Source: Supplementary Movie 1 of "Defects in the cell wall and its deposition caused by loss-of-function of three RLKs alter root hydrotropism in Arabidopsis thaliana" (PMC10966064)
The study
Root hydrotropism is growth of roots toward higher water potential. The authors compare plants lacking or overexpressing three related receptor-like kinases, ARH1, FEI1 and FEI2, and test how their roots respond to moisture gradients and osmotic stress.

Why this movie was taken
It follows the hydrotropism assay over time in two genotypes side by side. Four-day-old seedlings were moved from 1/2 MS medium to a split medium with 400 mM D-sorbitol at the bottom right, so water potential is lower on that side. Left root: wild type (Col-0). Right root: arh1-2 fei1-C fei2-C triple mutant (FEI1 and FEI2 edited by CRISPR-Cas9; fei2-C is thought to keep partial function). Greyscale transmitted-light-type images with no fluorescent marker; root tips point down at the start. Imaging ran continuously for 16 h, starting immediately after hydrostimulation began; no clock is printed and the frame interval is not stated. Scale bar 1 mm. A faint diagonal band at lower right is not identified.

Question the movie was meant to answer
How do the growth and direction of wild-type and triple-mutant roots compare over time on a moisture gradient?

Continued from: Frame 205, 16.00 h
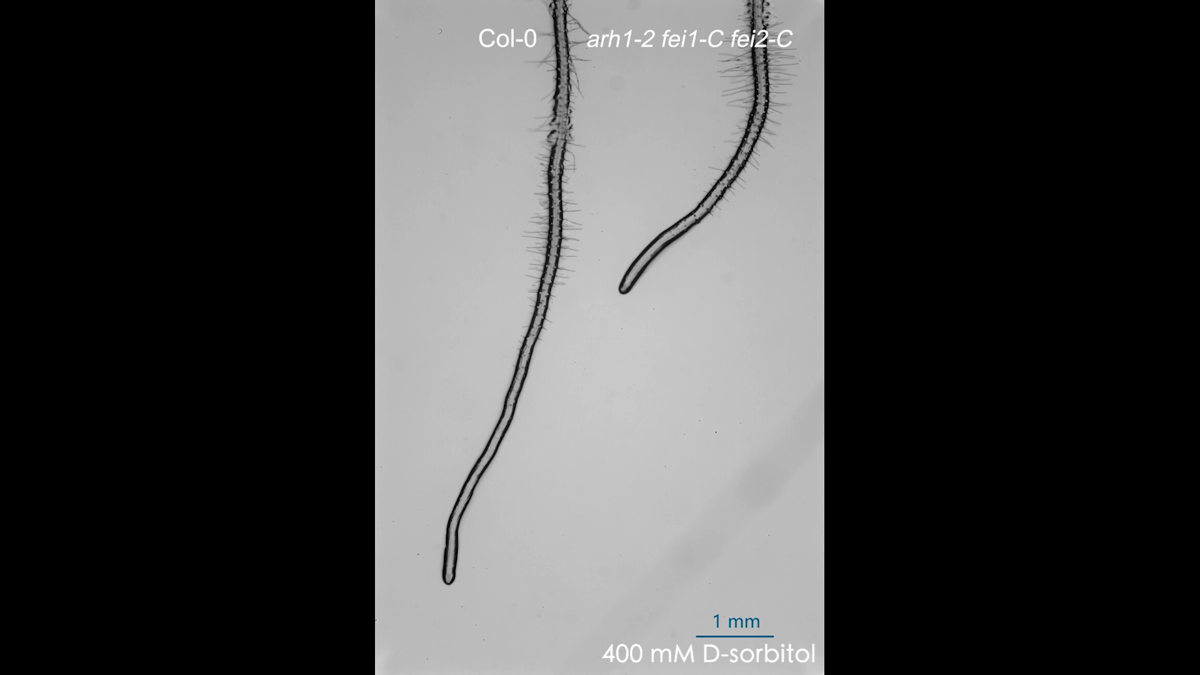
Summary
Root direction reflects competing signals acting on unequal flank elongation. Gravity sensed in the cap favours downward growth, and higher water potential on the left favours leftward bending. Neither root visibly wilted, and both grew throughout. They began at about 0.15 mm/h and sped up to about 0.31 (wild type) and 0.23 mm/h (mutant) by 12.39 h, then levelled off. Slow early growth is probably not the gradient alone: in the companion gravitropism movie, with no sorbitol described, the wild type also doubled its rate, from about 0.11 to 0.22 mm/h over 10–12 h.

The mutant tilted slightly by 2.20 h and its path reached about 30–35° by 6–8 h. It turned faster again to a peak near 50° at 10–11 h, stayed at 45–50° until about 14.5 h, then eased to about 38° by 16 h. The wild type started with a lean of about 11°, reached about 26° at 12.39 h, held it until about 13.6 h, and had turned almost straight down by 16 h. Bends stayed in place as cells stopped elongating and matured. Late downward turning in both probably reflects gravitropism, though nutation is possible.

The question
The movie answers partly. It clearly shows these two roots behaving differently: net tip displacement is about 4.0 mm for the wild type and 2.9 mm for the mutant, along mean directions about 18° and 36° from vertical. The 0.00 h frame shows the wild type's pre-existing lean, 8.31 and 12.39 h show the mutant's stronger bending, and 16.00 h shows the wild type heading down while the mutant remains tilted. In the companion movie, horizontal roots of both genotypes turned down on a similar schedule, so a general loss of gravitropism is an unlikely cause. This fits ARH1, FEI1 and FEI2 jointly restraining hydrotropism, but one root per genotype, different starting positions, an unmeasured gradient and no sorbitol-free upright control leave cause and reproducibility open. Wild-type curvature in another split-agar study kept rising to 36 h (PMC11085316), so this wild type's early return to vertical may not be typical. Individual gene roles cannot be separated.

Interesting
First, bending and elongation seem separable. The mutant grew at about three-quarters of wild-type speed from 4 h, while its turning started, slowed, quickened and partly reversed. Without the gradient the companion mutant was not slower (3.2 against 2.9 mm in 16 h). The deficit may therefore be conditional, as fei1 fei2 root defects are in high salt or sucrose (PMC4032291), or simply differ between roots. Confidence is moderate for the pattern and low for its cause. Kinematic analysis of many roots, with and without sorbitol, would test it.

Second, both roots later curved back downward, the mutant slightly from about 11–12 h and the wild type more completely after 13.6 h. The mutant can correct its course, but perhaps reaches a different balance with gravity. Other work finds that sorbitol itself attenuates gravitropism through MIZ1 (PMC12107133); a stronger effect of this kind in the mutant is one possibility. Confidence is moderate for the pattern, low for the cause. Clinostat growth, starchless pgm backgrounds and gravitropic reorientation on uniform sorbitol would separate these.

Third, the zone without obvious hairs lengthens gradually as growth speeds up, from about 0.8 mm to over 2 mm in the wild type and to about 1.4 mm in the slower mutant by 16 h. The companion wild type shows a similar change, to nearly 3 mm by 19 h, so osmotic stress is not needed to explain it. Faster elongation outrunning hair maturation, or a slow change in hair formation after transfer, fits better. Confidence is low to moderate; tracking hair age and position in both media would distinguish these.

